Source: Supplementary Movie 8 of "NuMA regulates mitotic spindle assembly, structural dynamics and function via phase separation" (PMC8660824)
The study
The authors examine how NuMA, a large protein that binds spindle microtubules, behaves in dividing human cells and what it does for the mitotic spindle. They use live imaging, protein depletion, mutants, drugs and purified protein.

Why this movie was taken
It is part of the description of the physical behaviour of NuMA bodies in living cells. The cells are NuMA-mACF cells, a human HCT-116 line in which the cell's own NuMA carries the green fluorescent tag mClover. They are in mitosis and treated with nocodazole, which depolymerizes microtubules. Green reports NuMA; brighter means more tagged NuMA. No other structure is labelled. Single panel, a close-up about 6 µm wide within a cell, by spinning disk confocal microscopy. One frame every 40 s, 7 frames, about 4 min; the clock is printed in red at top right. Scale bar 1 µm.

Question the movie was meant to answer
How do the shape, number and position of the NuMA bodies behave over a few minutes when microtubules are depolymerized?

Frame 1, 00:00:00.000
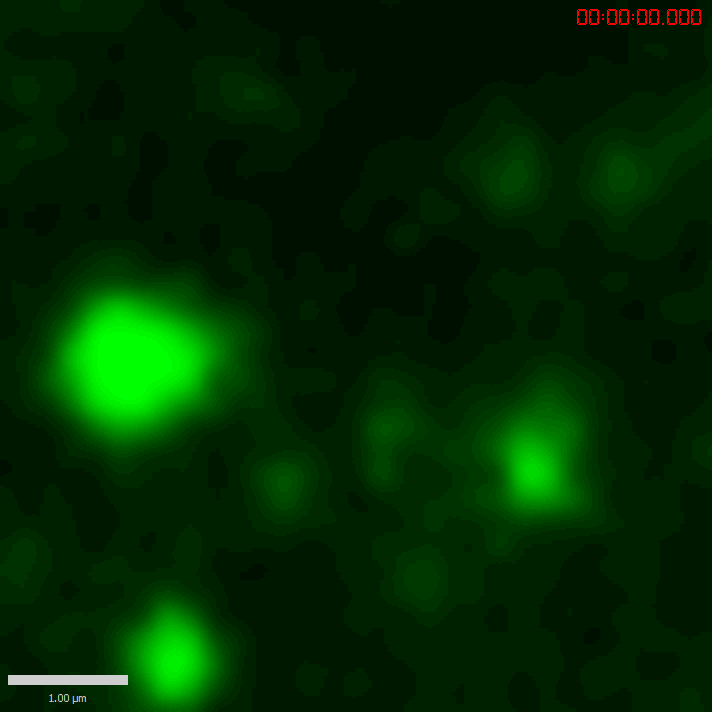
NuMA is a long coiled-coil protein that is stored in the nucleus during interphase and freed when the nuclear envelope breaks down. In other mitotic cells it binds microtubule minus ends even without dynein, then recruits dynactin and dynein there and so helps gather them into focused poles [PMC5706958]. Nocodazole should remove most of that scaffold, so the experiment asks whether NuMA bodies then stay as fixed aggregates, or move, meet, fuse, split and relax into rounder shapes as liquid-like condensates would. Removal may be incomplete: later work found that about 330 nM nocodazole leaves some microtubules in HeLa cells and that NuMA bodies do not form above 1.5 µM [PMC12669695].

At the start, NuMA is already unevenly distributed. Its mClover signal is concentrated in one dominant body a little over 1 µm across, two smaller bright bodies and several much fainter foci, over a weak, diffuse signal that probably includes a soluble pool. The largest body is compact but bulges on one side, and one of the smaller bodies has a dim extension, which could reflect recent or incipient merging, or simply neighbours too close to resolve. The largest body could be NuMA at a former pole, but another nocodazole-treated cell from this study fills with dozens of bodies after nuclear envelope breakdown, some of them large, so a pole is not needed to explain it. A single frame cannot separate fluid bodies from solid ones; the coming changes in shape, number and position are the test.

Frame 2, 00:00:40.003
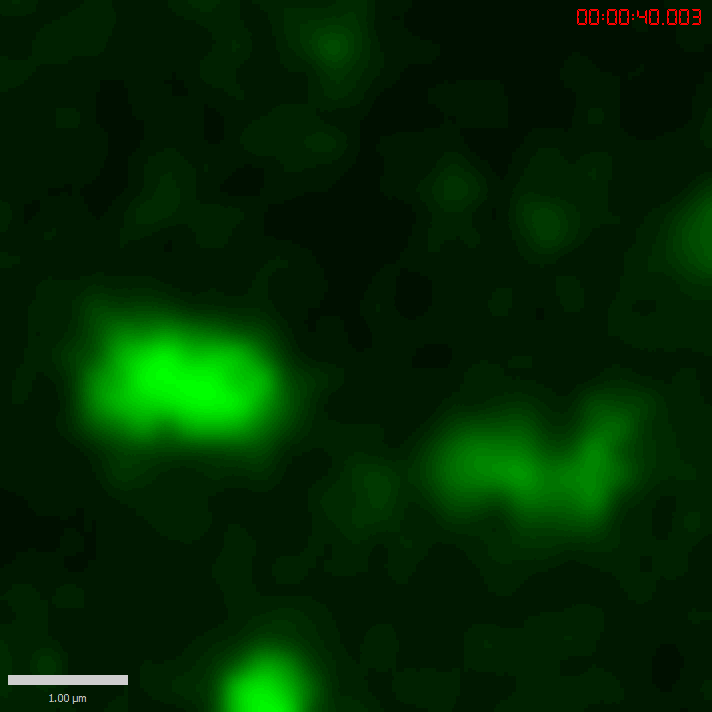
The NuMA bodies are mobile and change shape within 40 s, although nocodazole should have removed most microtubule tracks. The largest body has gone from compact to a bilobed form roughly 1.5 µm long with a shallow notch. Its total mClover signal is nearly unchanged while its brightest core has shrunk, so its NuMA is more likely spreading along the body than leaving it. It may be beginning to separate into two, but a lumpy body turning, or two touching bodies shifting in depth, would look similar.

The smaller body across from it now belongs to a dimmer, kinked chain. The chain carries roughly 40% more NuMA signal than the body did, so stretching alone does not explain it; a faint neighbour has probably joined, or more NuMA has entered focus. Neither structure has rounded up, so this frame shows deformability more than liquid-like relaxation.

The largest body and the lower compact body have moved in much the same direction, by about 0.4 and 0.8 µm, while the chain has hardly shifted. Shared cytoplasmic flow or cell movement may carry part of the group, but it is not uniform across these few micrometres, and displacement alone does not imply motor transport.

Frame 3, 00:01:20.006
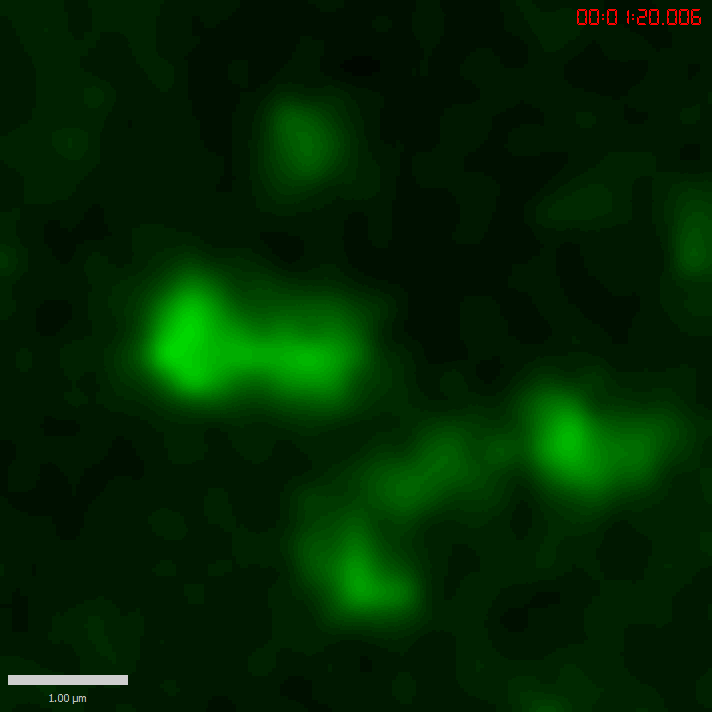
The largest NuMA body is being drawn out, which strengthens the idea that it is separating. It is now a dumbbell about 1.8 µm long, with two unequal lobes roughly 1 µm apart still joined by a continuous NuMA bridge about 0.5 µm wide, so fission is not complete. Surface tension alone would tend to round an isolated droplet, so something probably pulls or shears it: cytoplasmic flow, or surviving microtubules with motors. The second is realistic, because in another nocodazole-treated cell of this study labelled tubulin gathers on the NuMA bodies several minutes after nuclear envelope breakdown. No tubulin is labelled here, and two adhering bodies sliding apart would look similar.

The kinked chain has reorganized into a brighter, compact part with a dim tail. Faint NuMA now extends from it toward an irregular, angled body, perhaps the lower compact body after moving more than 1 µm, though NuMA entering from another depth is possible. The upper focus is brighter and, if it is the same one, has moved about 0.8 µm almost at right angles to the earlier common direction, so one uniform drift cannot explain everything. The bodies are clearly deformable, but rounding after fusion remains unseen.

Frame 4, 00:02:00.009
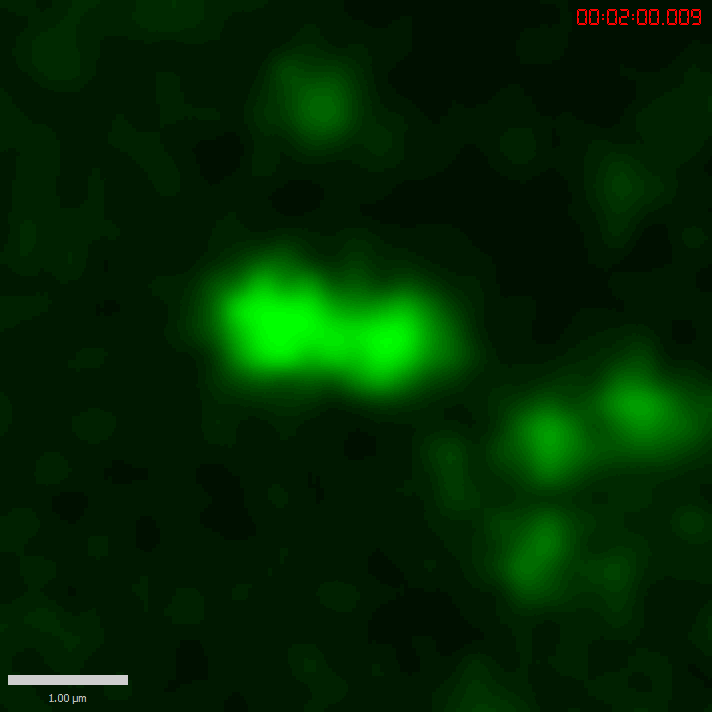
The largest NuMA body stays stretched without yet dividing: its lobes are about 0.9 µm apart, and the body is still more than twice as long as it is wide. The bridge is somewhat wider and stronger in mClover signal, but both lobes brightened with it and the neck is no shallower relative to them. A return to best focus explains this at least as well as NuMA flowing back into the neck, so the frame neither advances fission clearly nor reverses it. The pair has moved about 0.7 µm together, so the bridge probably couples them mechanically. In another nocodazole-treated cell of this line, a freshly fused pair shortened from about 1.6 to 1.2 times as long as wide within 80 s. This body has instead become and stayed elongated over a similar time, so something probably keeps it stretched, or its lobes are only loosely joined.

Across from it, the linked NuMA has resolved into three more compact bodies, two still joined by faint signal, and the arm toward the angled body is largely gone. The simplest reading is that the compact part moved on with the large body and the arm's NuMA condensed behind it, since both would need about the same shift; a split of the compact part from its tail is possible. The upper focus moved less and in another direction, so neighbouring NuMA bodies are not simply drifting as one.

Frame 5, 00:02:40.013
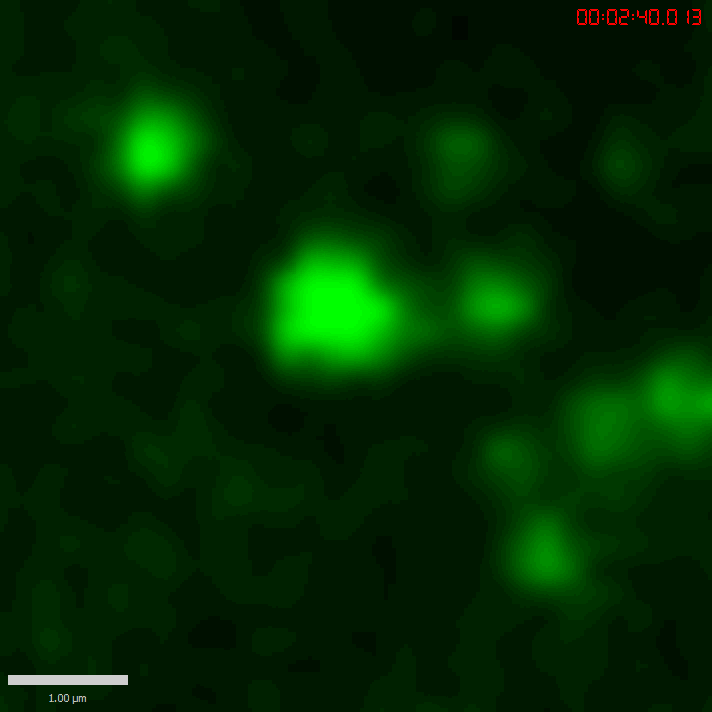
The stretched NuMA body has most likely divided. In place of the dumbbell there is a compact mass about 1.1 µm across and a dimmer body beside it, about 1.4 µm away centre to centre, with only a faint tail where the strong bridge was. The compact mass matches the former larger lobe in size and mClover signal to within about 10%. Had both lobes coalesced into it, about a third of their signal would have to have vanished. The motion fits too: the larger lobe and the nearby chain moved about 0.3 to 0.5 µm the same way, and the smaller lobe would have gone about 1 µm along that line, pulling away along the dumbbell's own axis.

The dimmer body carries no more than about a third of the smaller lobe's signal. The larger body gained far too little to have taken up the rest, so some NuMA probably left the focal plane or dispersed. Coalescence plus a newly arrived body therefore remains possible, though less likely. The dominant body went from more than twice as long as wide to nearly equal in both directions within 40 s, which is what a fluid body does once the pull is released, although a loosely joined pair coming apart would look similar.

A bright, nearly round body has appeared about 1.5 µm from the former upper focus. It is much brighter than that focus, so it probably came into the focal plane rather than assembling there.

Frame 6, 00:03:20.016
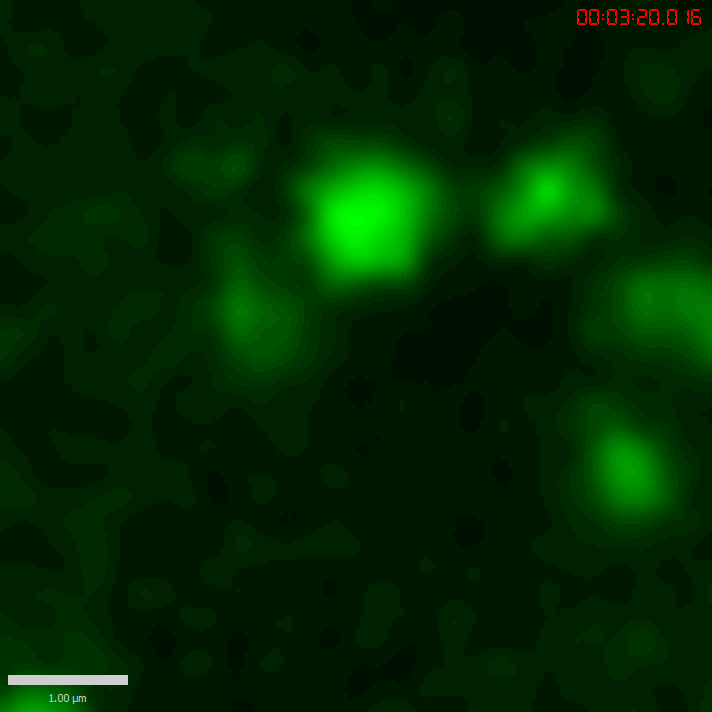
The dominant NuMA body and its dimmer neighbour stay separate, now about 1.5 µm apart with only a trace of signal between them, so the division has lasted another 40 s and the link has weakened further. The two have moved about 0.8 and 1 µm in nearly the same direction, and the lower body probably went about as far. Cytoplasmic flow or cell movement likely carries much of this group, so transport along surviving microtubules need not be invoked.

The dominant body is now almost as wide as it is long, the most equal proportions since it was first stretched, in keeping with relaxation of a fluid body after it is freed. It still looks faceted, but such small corners are near the limit of what this image resolves and say little about stiffness.

The neighbour has nearly doubled in signal and become an irregular mass about 1 µm across. The faint upper focus is no longer seen separately, but it held far too little NuMA to account for the gain even if it fused here. The dominant body dimmed over the same interval, so a shift in depth that favours the neighbour is the likelier cause.

The bright round body is gone and a dim, tailed one lies elsewhere, more likely exchange through the focal plane than rapid dissolution and assembly.

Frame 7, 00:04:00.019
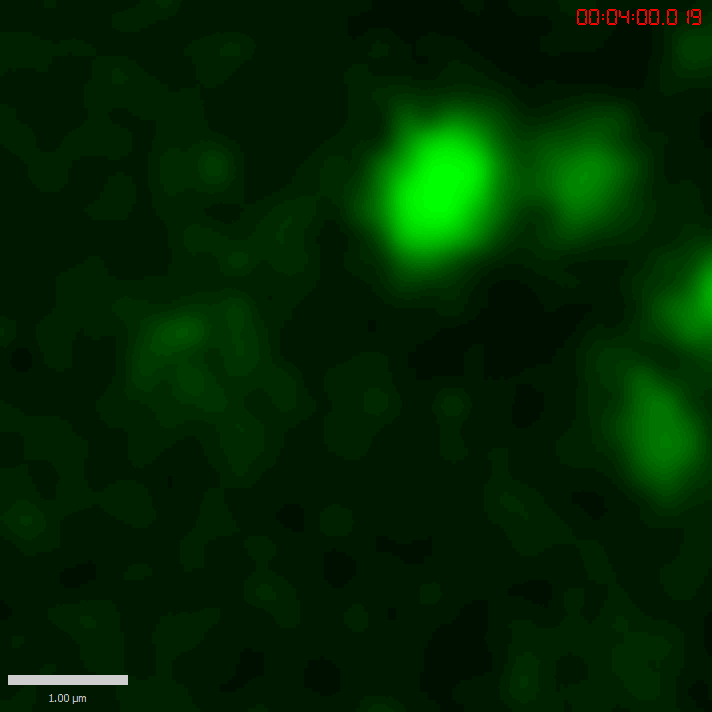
The dominant NuMA body and its dimmer neighbour are approaching again: their centres are now about 1.2 µm apart, down from 1.5 µm. The group is still moving, but the dominant body has turned and gone about 0.7 µm while its neighbour went only 0.3 µm, so the shared drift has local differences within it. Faint signal between them has strengthened, perhaps a renewed NuMA link, though overlapping blur could produce it. They have not fused, so the two parts remain distinct 80 s after they came apart, but they are free to meet again.

The dominant body looks smoother and brighter but is less round than before, an oval about 1.25 times as long as it is wide, so this is not further relaxation. It may be deformed by the same flow that moves it, or simply present a different side. NuMA may have passed into it as the neighbour dimmed, but opposite focus shifts fit equally well. The dim, tailed body has faded into diffuse patches, by dispersal or by leaving focus.

Over four minutes, NuMA bodies remained discrete yet mobile and deformable under nocodazole, and one most likely stretched, divided and rounded up. This favours soft, condensate-like assemblies over rigid aggregates, but a single plane every 40 s does not prove liquidity.

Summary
NuMA, released from the nucleus at mitotic entry, normally binds microtubule minus ends and recruits dynein to focus spindle poles. Nocodazole should remove most microtubules, so the bodies here probably reflect NuMA's interactions with itself, with any remaining tubulin, and with whatever moves the cytoplasm. At 0:00 most of the concentrated NuMA lay in one compact body just over 1 µm across, with two smaller bright bodies and faint foci. The large body became bilobed by 0:40 and a dumbbell by 1:20, and was still stretched at 2:00. By 2:40 it had most likely divided unequally: a compact mass matching the larger lobe stood 1.4 µm from a dimmer neighbour. The dominant body was roundest at 3:20, with the neighbour 1.5 µm away. At 4:00 they were 1.2 µm apart, unfused, and the dominant body was slightly oval again. It moved about 3 µm in all. Several neighbours shared parts of this drift, which favours cytoplasmic flow or cell movement, while smaller bodies also rearranged.

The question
The movie answers largely, with limits. Shape is clearest: one NuMA body stretches from compact to more than twice as long as wide (0:00 to 1:20), stays so at 2:00, then is nearly round at 2:40 and 3:20. Position also changes clearly, with largely shared drift plus local differences (2:00, 3:20, 4:00). Number is less certain. The best change is one body becoming two between 2:00 and 2:40, supported by matching size and signal, motion along the dumbbell's axis and a lasting gap. The smaller product's missing signal, one focal plane and 40 s gaps leave coalescence plus a new arrival possible. Distinct bodies, faint foci aside, varied between about three and six; no fusion is unambiguous. The behaviour favours soft, condensate-like bodies over rigid aggregates, without proving liquidity.

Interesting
A NuMA body stretches and most likely divides although most microtubules should be gone (1:20 to 2:40). In another nocodazole-treated cell of this study, tubulin gathers on the NuMA bodies minutes after nuclear envelope breakdown. Later work found that about 330 nM nocodazole leaves some microtubules and that NuMA bodies do not form above 1.5 µM [PMC12669695]. Residual microtubules with motors are therefore a serious candidate for the force, beside flow and actomyosin. I am fairly sure of the elongation and unsure of the force. Fast volumetric imaging with a microtubule label, a nocodazole dose series, then dynein or actomyosin inhibition, would test this.

The body stays elongated for over a minute, then is nearly round 40 s later. A fused pair in another cell of this line rounds up in about 80 s or a little more. This fits a body held stretched and then released, or a loosely joined pair that comes apart. Confidence is moderate, since blur and focus affect outlines. Super-resolution imaging, half-body photobleaching and timing of relaxation after contact would distinguish these.

One body stays dominant while smaller ones change around it. It may be NuMA gathered at a former pole, but another cell makes dozens of bodies, some large, without a visible spindle, so it may simply be the largest condensate. Its persistence is fairly likely; a centrosomal origin is a guess. Co-imaging centrin or pericentrin, or removing centrioles, would test it.

